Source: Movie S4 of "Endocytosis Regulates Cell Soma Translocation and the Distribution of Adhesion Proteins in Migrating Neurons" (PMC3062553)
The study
The authors ask whether clathrin- and dynamin-dependent endocytosis plays a part in the migration of young neurons. They use explants from the anterior subventricular zone (SVZa) of rodent brain (exact species for the explants not stated), embedded in a three-dimensional Matrigel/collagen gel, and film neurons that have left the explant.

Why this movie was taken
It shows one neuron given monodansyl cadaverine (MDC), a drug inhibitor of clathrin. Cells were filmed in normal imaging medium, then in medium with MDC for 30 min, then after washout into normal medium. The concentration for this cell is not given, and the two frames seen carry no label for the medium changes. Transmitted light (differential interference contrast), greyscale, no fluorescent marker. One image per minute; no clock or scale bar seen. The picture fills only a strip at the left with a cut corner; the rest of the frame is black.

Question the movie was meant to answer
How do the position and movement of the cell body and leading process compare before, during and after MDC?

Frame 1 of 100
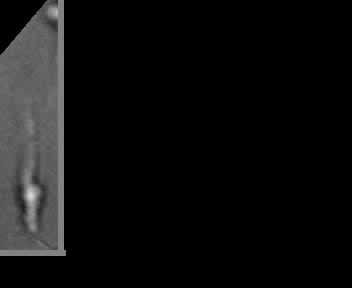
A young neuron from the anterior subventricular zone has left its explant and sits in a three-dimensional gel, polarised for migration. Its long, slender process is probably the leading process. It runs from the soma to a faint swelling, which may be a varicosity or the growth cone, since the tip fades into the gel. The soma is widest and most refractile at the base of this process, probably where the nucleus lies, and tapers behind into a stout tail. A thin strand beyond the tail could be a trailing process or a gel fibre, and part of another cell lies ahead.

In other work, such neurons move in two strokes: the leading process extends and explores, then the nucleus and soma jump forward, driven by microtubule-dynein pulling and actomyosin contraction, often at the rear. Adhesions must also be released behind. Clathrin-mediated endocytosis could help by internalising integrins and recycling membrane, and MDC tests this, although it also inhibits transglutaminases and so is not perfectly specific.

By its position in the series, this should be the pre-drug baseline. The tapered rear would fit a soma that is advancing or about to, but one frame shows polarity, not movement, and DIC cannot show adhesions or endocytosis.

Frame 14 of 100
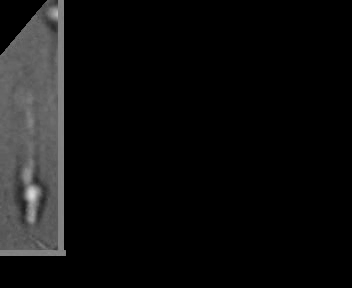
The neuron draws in its rear while its soma holds its place, so the cell body shortens from behind. The tail keeps its length for the first several minutes, pulls up mostly between frames 9 and 11, then partly refills by frame 12. By frame 14 it is about half a soma width shorter and blunter than at the start. A quick pull followed by a partial rebound suggests fluctuating actomyosin tension on a rear that is still attached, rather than one clean release, though DIC shows neither adhesions nor myosin.

Ahead of the soma, the base of the leading process fills into a distinct swelling by frame 10 and keeps it. In other migrating neurons, such a swelling extends before the nucleus translocates (PMC7642122), so this cell may be preparing a nuclear step. Cytoplasm pushed forward by rear contraction could also produce it. Faint material now reaches farther along the leading process, suggesting modest tip extension, although focus could contribute.

The strand behind stays as the tail withdraws, so it is not this cell's trailing process; it could be a gel fibre or another cell's process. This is probably still baseline.

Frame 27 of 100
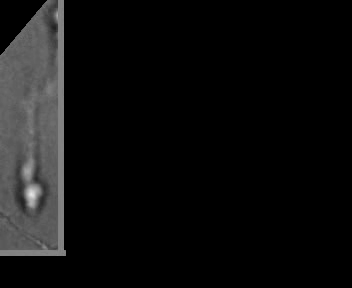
The neuron keeps gathering in its rear, but its nucleus does not step forward. The tail shortens sharply between frames 14 and 17 by about a soma width, then only creeps in, leaving a compact, pear-shaped soma. This second quick withdrawal fits stepwise release of rear attachments under contractile tension, although retraction by itself need not move the cell. The refractile centre of the soma stays where it was, and the dilation ahead of it persists, so any nuclear jump it prepares is delayed. Traction from the front may be too weak, or the nucleus may be poorly coupled to the forward pull.

The leading process stays extended. From frame 18, a faint patch lies to one side of its tip, with a tenuous link in some frames. The neuron may be branching or turning its growth cone to explore, but another cell's process or a focus change could explain this.

Behind the tail, a fine branched structure appears between frames 16 and 20 and resolves by frame 23 into a long oblique line joined to the strand. Such remodelling within minutes suggests the slender process of another cell, probably a neuron exploring the same gel, rather than a passive gel fibre. Without medium labels, the stalled soma cannot be assigned to MDC.

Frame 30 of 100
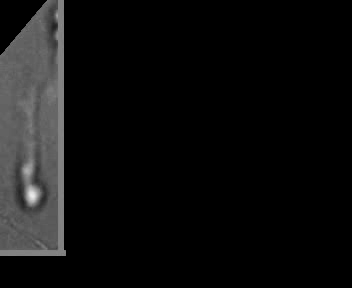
The neuron rounds up its cell body without moving it forward. The soma keeps its pear shape through frame 29, then within one minute the short rear stub merges into a compact, nearly oval body. Its rear edge hardly advances and its front holds, so this is a change of shape rather than nuclear translocation. Cortical actomyosin tension acting on a weakly anchored rear could do this. The strand behind also loses contrast, so a focus shift may exaggerate the rounding.

The dilation stays in place ahead, joined to the soma by a clearer neck, and the nucleus has still not followed it. The leading process remains extended, and its distal end now looks forked, with one faint arm continuing ahead and another angling sideways. This strengthens the case for branching.

No medium change has been marked so far, so the rounding belongs provisionally to the baseline. A pause of about half an hour is ordinary for such cells: cortical interneurons wait about 31 min between nuclear steps (PMC7642122).

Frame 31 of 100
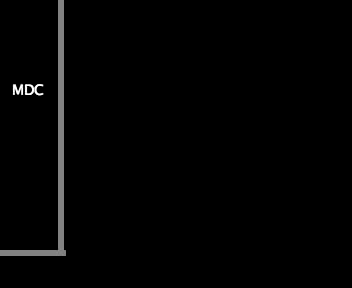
The neuron is about to be exposed to MDC; this frame is a title card and shows no cell, so nothing can be read about its behaviour here. If the card opens the drug phase, as seems likely, frames 1 to 30 are the baseline. The stepwise tail withdrawal, dilation, possible branching and final rounding then all occurred without the drug.

The untreated neuron therefore could retract its rear and reshape its soma, yet the centre of its soma made no measurable advance in these 30 minutes. That matters for what follows: a soma that simply stays put under MDC would be weak evidence of inhibition, because migrating neurons normally pause between nuclear jumps. If clathrin-mediated uptake helps release adhesions or recycle membrane, its loss might prolong the pause or destabilise the leading process. The real time taken by the medium change is not shown, so the cell could also move unseen behind the card.

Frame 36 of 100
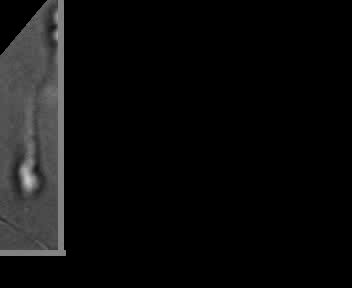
The neuron has moved its cell body forward while the title card hid it. Compared with frame 30, the rear edge and the refractile centre of the soma both lie about one soma width farther forward, while the neighbouring cell and the strand behind have kept their places, so this is movement of the cell and not of the field. The dilation has stayed where it was, and the rear lobe, probably holding the nucleus, now presses against it. This looks like the nuclear step that the dilation had been preparing. It ended the baseline pause during the medium change, but whether before or after MDC reached the cell cannot be told, nor can its speed.

The soma is compact, with almost no tail. The leading process is still extended; if the drug is already acting, blocking clathrin-coated uptake has not quickly dismantled it, perhaps because its shape depends on microtubules that MDC does not directly target.

Distally, the process fades and a faint line angles toward the cell ahead, consistent with the earlier side arm, though it could be the neighbour's process. The soma was able to advance close to the start of treatment, so any arrest has to be judged from here.

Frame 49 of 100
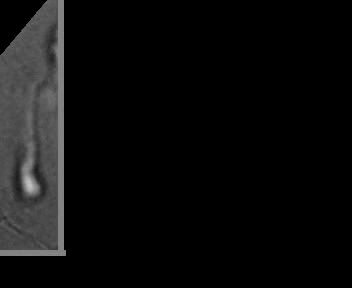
The neuron makes no nuclear jump during these 13 minutes, probably all in MDC. After its step during the medium change, the soma slips backward by about a third of its width, first by frames 40 to 42 and, after a brief return at frames 43 and 44, again by frame 47. The strand behind keeps its place and the neighbour holds still during the first slip, so drift explains little of this. The rear lobe relaxes away from the dilation and the two blend into one elongated, bent body, while the proximal leading process becomes thicker. Elastic recoil of a soma that has lost forward pull could do this, as could weakened rear contraction. Losing rear adhesion turnover or membrane recycling could leave the cell this way, but a half-hour stall also occurred at baseline, so arrest cannot be credited to MDC.

The leading process stays extended and is traceable to its distal bend again by frame 49, after fading in some frames, so loss of the process is not the cause of the stall. Ahead, the neighbouring cell's visible part changes shape and its refractile body shifts rearward after frame 45, suggesting that cell movement has not stopped altogether.

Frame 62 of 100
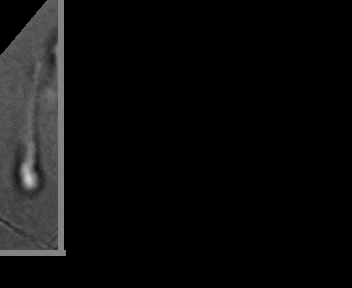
The neuron redirects and probably extends its leading process while its soma makes only a small net advance, probably still in MDC. New tip material appears beyond the distal bend at frames 51 to 56, as the bend toward the neighbouring cell fades. By frame 58 the process runs straighter and farther, and its tip hooks at frame 60 before looking straight again. Actin-driven exploration followed by microtubule entry could do this, so clathrin-dependent uptake, if effectively blocked, seems dispensable for tip remodelling here. Improved focus could exaggerate the extension, and if the bend belonged to the neighbour, the process was redirected less than it appears.

The rear edge and refractile centre of the soma move forward by a little under half a soma width, about half of that by frame 53, while the strand behind stays put. This roughly undoes the earlier backward slip, so the soma has gained almost nothing since the drug phase began. It becomes more compact, consistent with rear contraction rather than a full nuclear jump. A working tip with a lagging soma would fit impaired coupling or adhesion release, but an ordinary pause would look the same.

The patch beside the tip stays separate as the process passes it, weakening my earlier branching interpretation.

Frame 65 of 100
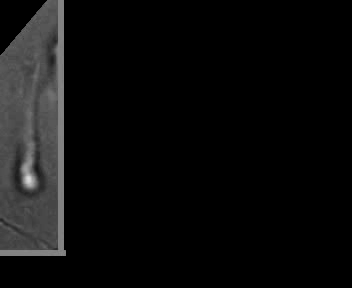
The neuron keeps its soma in place and its leading process extended over these three minutes. Its rear and front edges hardly move, and the process tip reaches about as far as before. The distal process bows slightly, a shift too small to call a new turn. The lobes of the soma look a little more distinct, but the abrupt contrast change between frames 63 and 64 is probably compression, not nuclear movement.

If MDC exposure began near frame 36, this is close to the end of the 30 min treatment. Over that phase, the cell kept its polarity and remodelled its process tip, while its rear drew in without a clear nuclear jump. This would fit a greater need for clathrin-dependent uptake in soma advance, perhaps through adhesion release, than in maintaining the process. The slow baseline leaves an ordinary pause equally possible; resumed nuclear steps after washout would favour a drug effect but, in one cell, not prove it.

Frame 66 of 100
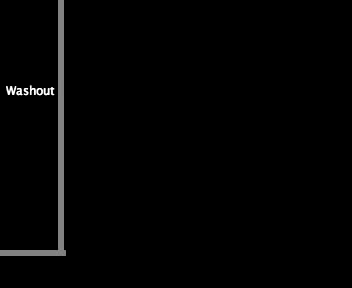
The neuron now passes from MDC into drug-free medium. This card reads "Washout" and hides the cell, so no response can be read yet. It does firm up the timeline: frames 36 to 65 span about 30 minutes at one image per minute, matching the stated treatment. The redirected process tip, the rear drawing in and the absence of a clear nuclear jump therefore very probably all belong to the MDC phase, which earlier notes could only presume.

The neuron left that phase with an intact leading process and a compact soma, so any recovery would not need to rebuild polarity. If blocked clathrin uptake was holding the soma back, renewed adhesion turnover and membrane recycling could let the nucleus advance. Recovery may lag, because MDC must diffuse out of the gel and, as a weak base, probably lingers in acidic compartments. A prompt jump could still be the chance end of an ordinary pause.

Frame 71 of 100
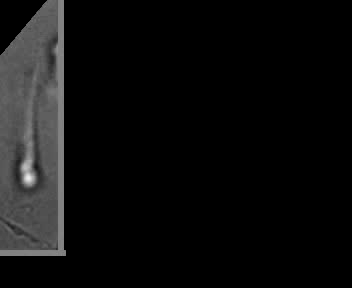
The neuron comes out of the drug phase still polarised, and this first view after washout gives a starting point for recovery rather than evidence of it. Its soma lies almost where it was at the end of MDC, so unlike the first medium change this one hid no step, and handling by itself did not move the cell body. The leading process runs almost straight from a broad base to a fine tip near the neighbouring cell, so the microtubule-supported shaft survived both treatment and medium change. The soma is compact and tailless, with a large, refractile rear lobe, probably holding the nucleus, pressed against a smaller lobe at the process base. The nucleus may be poised to enter the dilation, but the lobes are still distinct, so no completed nuclear step can be claimed. Residual MDC may still be acting.

The oblique strand behind shows a spindle-shaped thickening, further evidence that it is a slender cell or process. Its course has not shifted across the gap, so it still serves as a landmark.

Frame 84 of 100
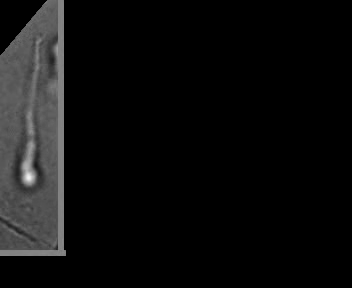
Within about 13 minutes of imaging resuming after washout, the neuron lengthens its leading process again, but its nucleus has not followed. The process barely lengthens until frame 75, then grows rapidly to frame 80, mostly in the two minutes to frame 77. It gains roughly a quarter of its length and passes alongside the neighbouring cell. Growth then slows as the tip forks by frame 82 and becomes hooked by frame 84, as expected of an actin-driven growth cone sampling the gel. Sharper focus may add to the apparent gain, but not easily explain the changing fork.

Behind the tip, the dilation spreads into a thicker proximal shaft with shoulders and constrictions, probably as cytoplasm and organelles move forward. The soma holds its place.

Renewed membrane recycling could feed this growth, but the tip also extended in MDC, so recovery is not proven. The missing nuclear jump could reflect residual drug or a long but ordinary pause, like the half-hour stall at baseline.

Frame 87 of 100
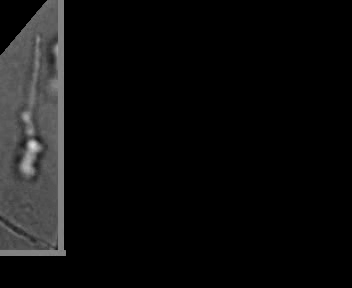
The neuron's cell body now moves forward, in the first clear sign of soma advance since washout. Its rear edge holds until frame 85, then draws in by roughly half a soma width over two minutes while the strand behind stays put, so this is not drift. As the rear lobe loses refractility, the proximal shaft widens ahead of it. A side shoulder appears at frame 86 and becomes a bright, bulky swelling by frame 87, with a smaller bulb rounding up farther along.

Contraction at the rear is probably squeezing cytoplasm forward, and the nucleus may be entering the shaft. However, the bright spot changes place too abruptly to be tracked as one moving nucleus, and the sideways bulges could be pressure-driven blebs or buckling of the shaft.

The tip loses its hook but keeps its reach, so the process may be anchoring the pull. This timing fits restored adhesion release after MDC, but the end of an ordinary pause remains possible.

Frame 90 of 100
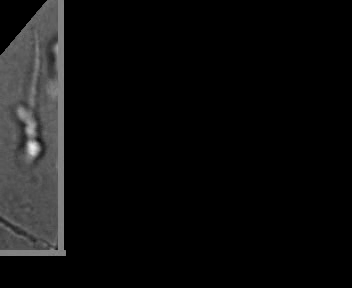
The neuron empties its rear and moves that volume forward, continuing the soma advance that began after frame 85. The rear lobe narrows to a tapered tail by frame 88, then shrinks sharply between frames 89 and 90 to a faint stub. The rear edge gains roughly another soma width while the strand behind holds still. Slow narrowing followed by quick withdrawal again fits rear contraction ending in adhesion release.

The bright swelling rounds up but does not advance. If it holds the nucleus, the rear has caught up with a nucleus that is now pausing. Ahead, the neck thickens and the bulb grows into a stout lobe angled off the shaft, mostly in the last minute. Its growth over several minutes weakens my earlier bleb idea; contents jammed in a buckled shaft, or a new side protrusion, fit better.

The leading process keeps its reach, so it could still serve as an anchor. Rear retraction after washout is stronger than in MDC, but rapid retraction also occurred at baseline.

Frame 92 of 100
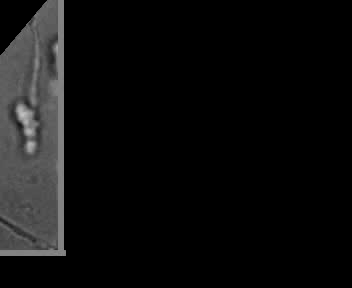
The neuron shifts most of its visible bulk from the rear swelling into the front lobe, while its rear edge gains about another half soma width. Between frames 90 and 91 the rear swelling narrows and loses refractility as the front lobe widens and brightens. By frame 92 that lobe is the largest part of the cell, and the rear is a small remnant behind a narrow neck, though compression exaggerates this gap. The opposite changes over two minutes suggest that rear contraction is driving contents forward through constrictions. The nucleus may be among them, which weakens my suggestion that it was paused in the rear swelling, but DIC does not resolve it.

The front lobe grows beside the shaft rather than straight along it, so the forward flow may be meeting resistance at the base of the leading process. The process stays extended, looks stouter, and now reaches the edge of view with a possible fork, consistent with continued tip exploration, although focus may contribute.

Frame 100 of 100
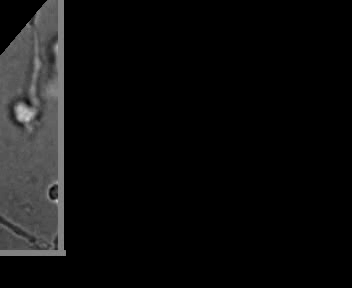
The neuron completes a forward transfer of its cell body, with a pause followed by a fast rear release. The rearmost part of its beaded tail first extends backward again by about half a soma width to frame 94, then draws in slowly to frame 98, so an attachment or narrow constriction probably kept it there. Between frames 98 and 99, within one minute, the tail collapses by more than a soma width into a short oblique stub, and by frame 100 little remains. The front lobe rounds up without advancing. Contraction ending in adhesion release would explain this stick-then-snap behaviour, and the nucleus now very probably lies in the rounded soma.

The leading process survives the recoil, bending into the soma's side, so the body has caught up beside its base rather than moving along it. Another round cell or cell part enters at the edge of view from frame 97, well behind the neuron.

The soma made its largest translocation after washout, about four soma widths in 15 minutes, against almost none in 30 minutes of MDC. That fits reversible dependence on endocytosis. However, the baseline soma also stood still, a one-width step was hidden by the first medium change, and MDC has other targets, so one cell proves nothing.

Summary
A migrating young neuron normally extends a leading process, then pulls its nucleus and soma forward while contracting and releasing its rear. At baseline (frames 1–30, about 30 min), this neuron's tail withdrew in two pulls (frames 9–11, with partial rebound, and 14–17), a dilation filled at the base of its process, and the soma rounded at frame 30 without advancing. Behind the MDC card (frames 31–35), the soma stepped forward about one soma width and closed on the dilation, while the neighbouring cell and the strand behind kept their places. In MDC (frames 36–65), the soma slipped back by about a third of its width, then recovered, for almost no net change. The leading process survived, redirected and probably lengthened (frames 51–58). No step was hidden by the washout card. After washout (frames 71–100), the process grew quickly at frames 75–80 and its tip forked. From frame 85, about 15 min after imaging resumed, the rear drew in and cell contents passed forward through swellings and constrictions. After a pause, the remaining tail collapsed at frames 98–99, leaving a rounded soma about four soma widths ahead, beside the base of its process. Rear contraction with stepwise adhesion release probably drove this, although DIC shows neither myosin nor adhesions.

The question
The movie answers partly. Soma advance was none at baseline, one soma width during the unseen medium change, almost none in MDC and about four widths after washout. The leading process persisted throughout and remodelled its tip in MDC as well as after washout, so MDC did not abolish process extension here. The sequence of step, stall and large step fits reversible inhibition, because the last step seen before the stall fell near MDC addition. The card hides whether that step came before or after the drug arrived. Stalls are also normal: this cell stood still for the whole imaged baseline, and cortical interneurons pause about 31 min between nuclear steps (PMC7642122). The other neuron given MDC (Movie S5) advanced steadily at baseline and slowed in MDC, but squeezed its soma contents into its process late in MDC (about frames 56–62), so the block there was not complete. One cell cannot decide.

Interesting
1. The tip advanced while the soma lagged in MDC, and its growth preceded soma movement after washout. Tip growth may depend less on clathrin-mediated uptake than soma advance does. Confidence is low to moderate, given the baseline stall. Tracking tip, centrosome and nucleus in many cells, with vehicle exchanges imaged without a gap and acute clathrin or dynamin inhibition, would test this.

2. The rear repeatedly held and then withdrew quickly, at baseline (frames 9–11 and 14–17) and after washout (frames 89–90 and 98–99), and it rebounded before some withdrawals (frames 11–12 and 92–94). Adhesions may fail under tension rather than dissolve gradually. Confidence is moderate for the pattern, low for the mechanism. Imaging integrin or paxillin with myosin II, with and without blebbistatin, would test it.

3. The soma passed through beaded constrictions and ended rounded beside the process. The neuron in Movie S5 passed through similar lobes and then regained a smooth, polarised shape, so squeezing of this kind need not mean death. The late rounding here could still reflect stress or partial detachment. Confidence is low. A nuclear label, a viability dye and longer filming would separate these.

